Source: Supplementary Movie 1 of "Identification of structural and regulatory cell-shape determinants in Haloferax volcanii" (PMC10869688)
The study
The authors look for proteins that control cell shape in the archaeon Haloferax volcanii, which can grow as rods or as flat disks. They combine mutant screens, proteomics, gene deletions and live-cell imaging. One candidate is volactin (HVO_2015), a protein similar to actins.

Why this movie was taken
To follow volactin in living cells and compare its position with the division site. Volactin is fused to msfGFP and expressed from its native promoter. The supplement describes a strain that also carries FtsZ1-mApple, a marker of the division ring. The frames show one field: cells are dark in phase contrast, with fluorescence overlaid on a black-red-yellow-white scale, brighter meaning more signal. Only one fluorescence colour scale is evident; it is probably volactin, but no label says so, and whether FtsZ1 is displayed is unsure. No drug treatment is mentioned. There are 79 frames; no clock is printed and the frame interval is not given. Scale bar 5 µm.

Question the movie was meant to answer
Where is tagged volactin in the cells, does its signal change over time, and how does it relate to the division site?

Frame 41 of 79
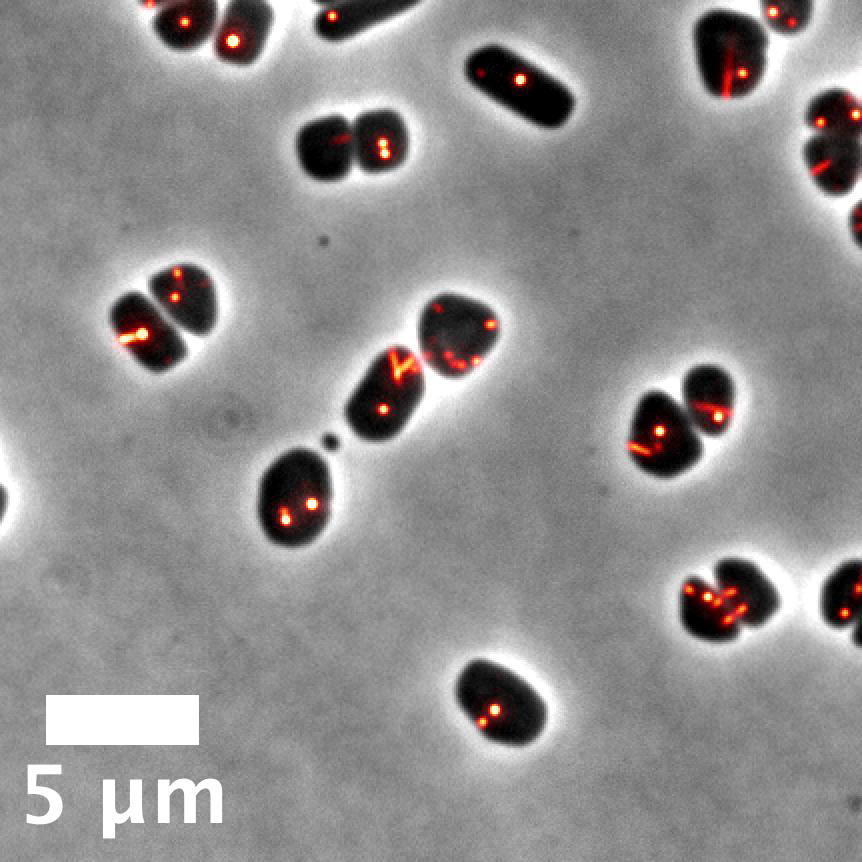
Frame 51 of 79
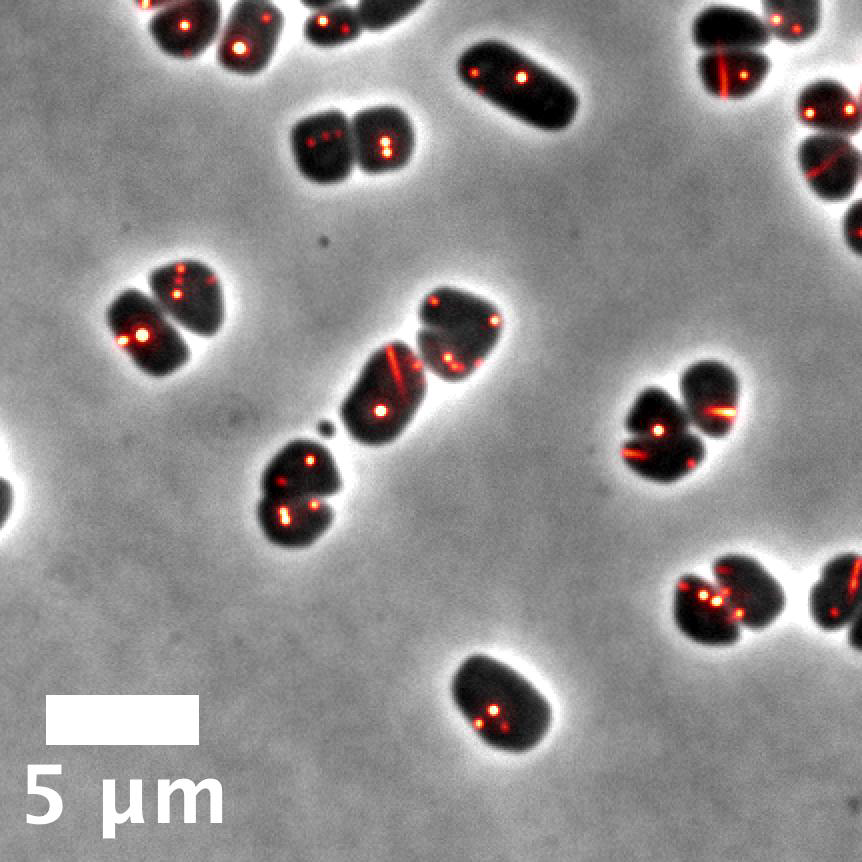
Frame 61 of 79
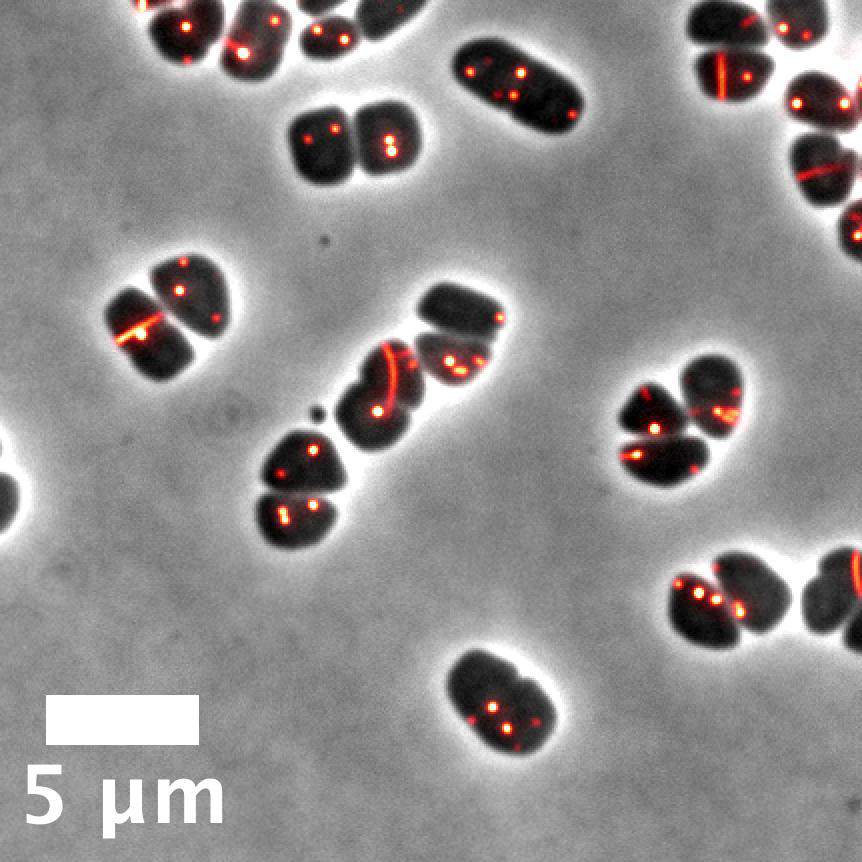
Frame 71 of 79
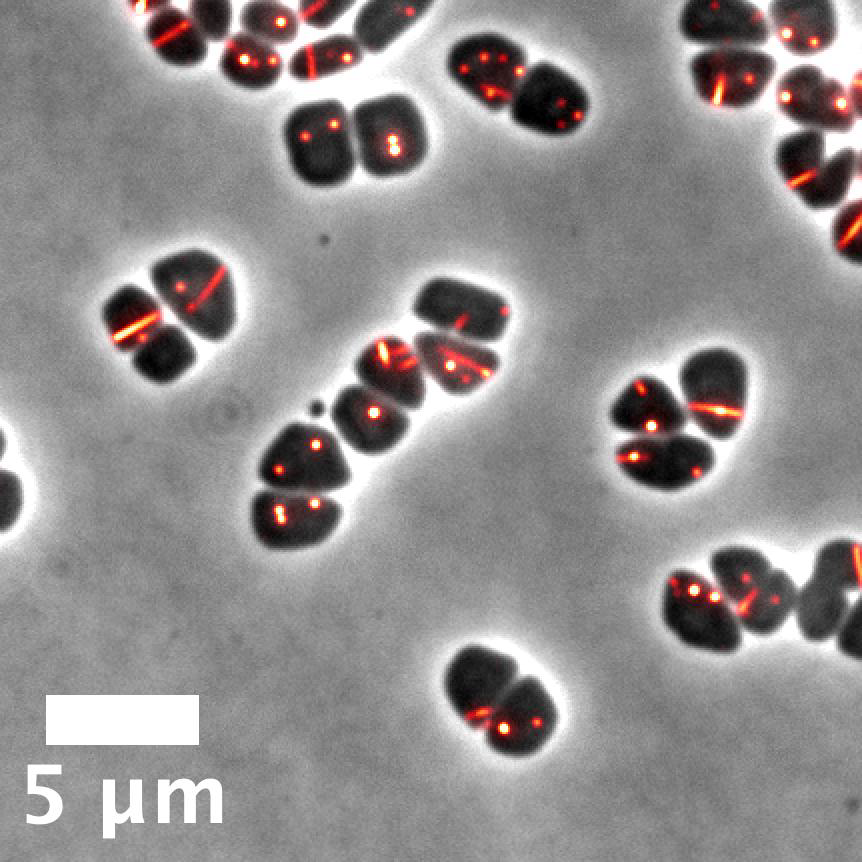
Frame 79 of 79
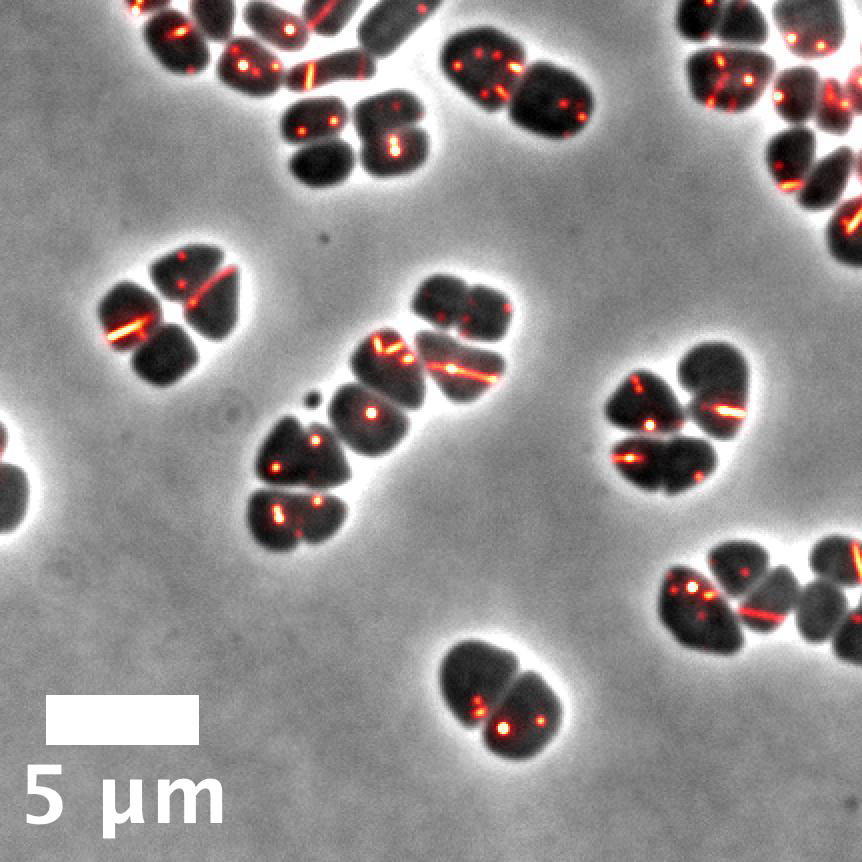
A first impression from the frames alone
Newly made division faces may anchor volactin filaments that run inward, roughly perpendicular to the new face. Seen: the horizontal rod's sparse daughter makes its first filament inward from the cleft (41-43). The elongated half beside the short rod gains a dim spot on the face toward its sister at 67, which becomes an inward bar by 70-71. The upper-edge daughter's filament meets its new boundary, and a plate daughter's filament reaches the face toward its sister. The notes report some of these separately. Inference: a recent division face could hold a membrane nucleator or anchor left by the division machinery. If the next plane is also perpendicular to that face, this alone would make filaments and later furrows look parallel, without either directing the other.

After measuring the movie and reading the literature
Do new division faces seed archaeal actin filaments?
Filaments of the archaeal actin volactin do touch freshly made division faces, perhaps somewhat more often than chance, but in three of the four cases offered as evidence the filament or its base spot was there before the division or stood on another wall.

Two tests the claim needs cannot be run here: whether FtsZ1 or SepF remnants sit at filament bases (FtsZ1 is not evident in this movie), and a large count with filament origin known. The test that could be run, contact with new faces against random placement, came out mixed.

Volactin, an actin of the archaeon Haloferax volcanii, forms filaments that grow and vanish inside dividing cells. The first reader proposed that a fresh division face carries an anchor or seed for them. All four cited cases do show contact with a new face. Followed backwards, three of four do not begin there as new growth. In the upper-edge cell the filament stands on the old bottom wall from frame 1, crosses the future division plane, and the septum closes across its tip. In the plate's lower-left daughter the base is on the outer wall and the tip arrives some 27 frames after the face formed. In the horizontal rod the focus predates the division, and the filament soon leaves the face. Only the round cell's upper half shows a spot first seen on a face already formed.

Across 12 divisions I scored 16 daughters with filaments. Evidence against my reading: the first detected filament touches the new face in 11 of 16 daughters where 6.5 are expected (p=0.02), and steep angles are over-represented (8 of 16 against 4.5, p=0.05, also after exclusions). Evidence for it: viewing those 11, three are septum or sister-signal errors, three are filaments cut by the septum, three span the cell or stand on another wall, and two are inward bars appearing after division; this sorting was by eye. Without glow and pre-division filaments the count is 5 of 10 against 3.9 (p=0.34), with little power. Angle also follows the long axis of elongated cells (r=0.91), so shape may explain steepness.

The source paper already reports tip anchoring, cell-spanning filaments and filaments connecting siblings at division (Fig. 5); Supplementary Fig. 8 adds nothing on position. It does not score face age. One cell, the upper-edge one, keeps a septum-cut filament, whereas the paper describes depolymerisation before cytokinesis. Salactin in Halobacterium grows from poles, a related but different arrangement.

Conclusion, for these cells only: new faces do receive filaments, several by inheritance through the closing septum (about 70% likely as the main account; inferred beyond the cited cells). A special seed on the new face is not shown (about 18%), but a modest enrichment is not excluded. Lineage-resolved imaging of volactin with FtsZ1 or SepF would decide.

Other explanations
(a) Nucleator or anchor left by division on the new face (first reader). For: inward bars starting from new faces in 4 cells (rod, round-cell upper half, top rod, lower-right) and the first-detection excess (11 of 16 vs 6.5). Against: the focus predates the septum or lies by the future cleft in 3 of those 4 cells, the rod's filament leaves within a few frames, C lower is 0 of 26. FtsZ1/SepF at the base cannot be tested: FtsZ1 is not evident in the movie. About 18%.
(b) Shape alone sets the angle. For: r=0.91 with long-axis angle. Against: G lower follows the long axis. The random-placement null keeps the outline but not a preference for the short axis, so this is not excluded and may account for the angle excess; compatible with the best explanation.
(c) Septum glow or sister signal taken as filament. True for 3 of the 11 new-face first detections, so it inflates the count; not for the 4 cited cases.
(d) FtsZ1 shown in the same colour. The signals match the volactin panels of Fig. 5b-c and do not mark furrows. Under 3%.

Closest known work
PMC10869688 (source, opened) is nearest: tip-anchored spanning filaments and filaments connecting siblings. It does not score the age of the face, and says connecting filaments depolymerise just before cytokinesis. PMC10746226 (salactin in Halobacterium salinarum, opened at passages): actin filaments grow from cell poles to midcell and shrink; always polar, tied to DNA distribution. PMC8187382 (SepF, abstract only): SepF with FtsZ1/FtsZ2 at midcell, no volactin. PMC7427965 (S. aureus, abstract only): each plane perpendicular to the previous one; bears on the geometric rival. Left as new: only that 1 cell (upper-edge) clearly keeps a septum-cut filament in a daughter, plus an unproven excess of first contacts on new faces.

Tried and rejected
First detection counted grey septa and merged spots as filaments and was replaced by a colour-difference mask, which still makes errors at septa. One run returned nothing. My first draft left out the first-detection count; it was then tested over thresholds and tolerances and speaks against me. The exclusion list for pre-division filaments was made by eye after seeing the data. Movie 2 has no time axis and Fig. 5b no lineage, so neither can test face age. Frame-level p-values were not used.

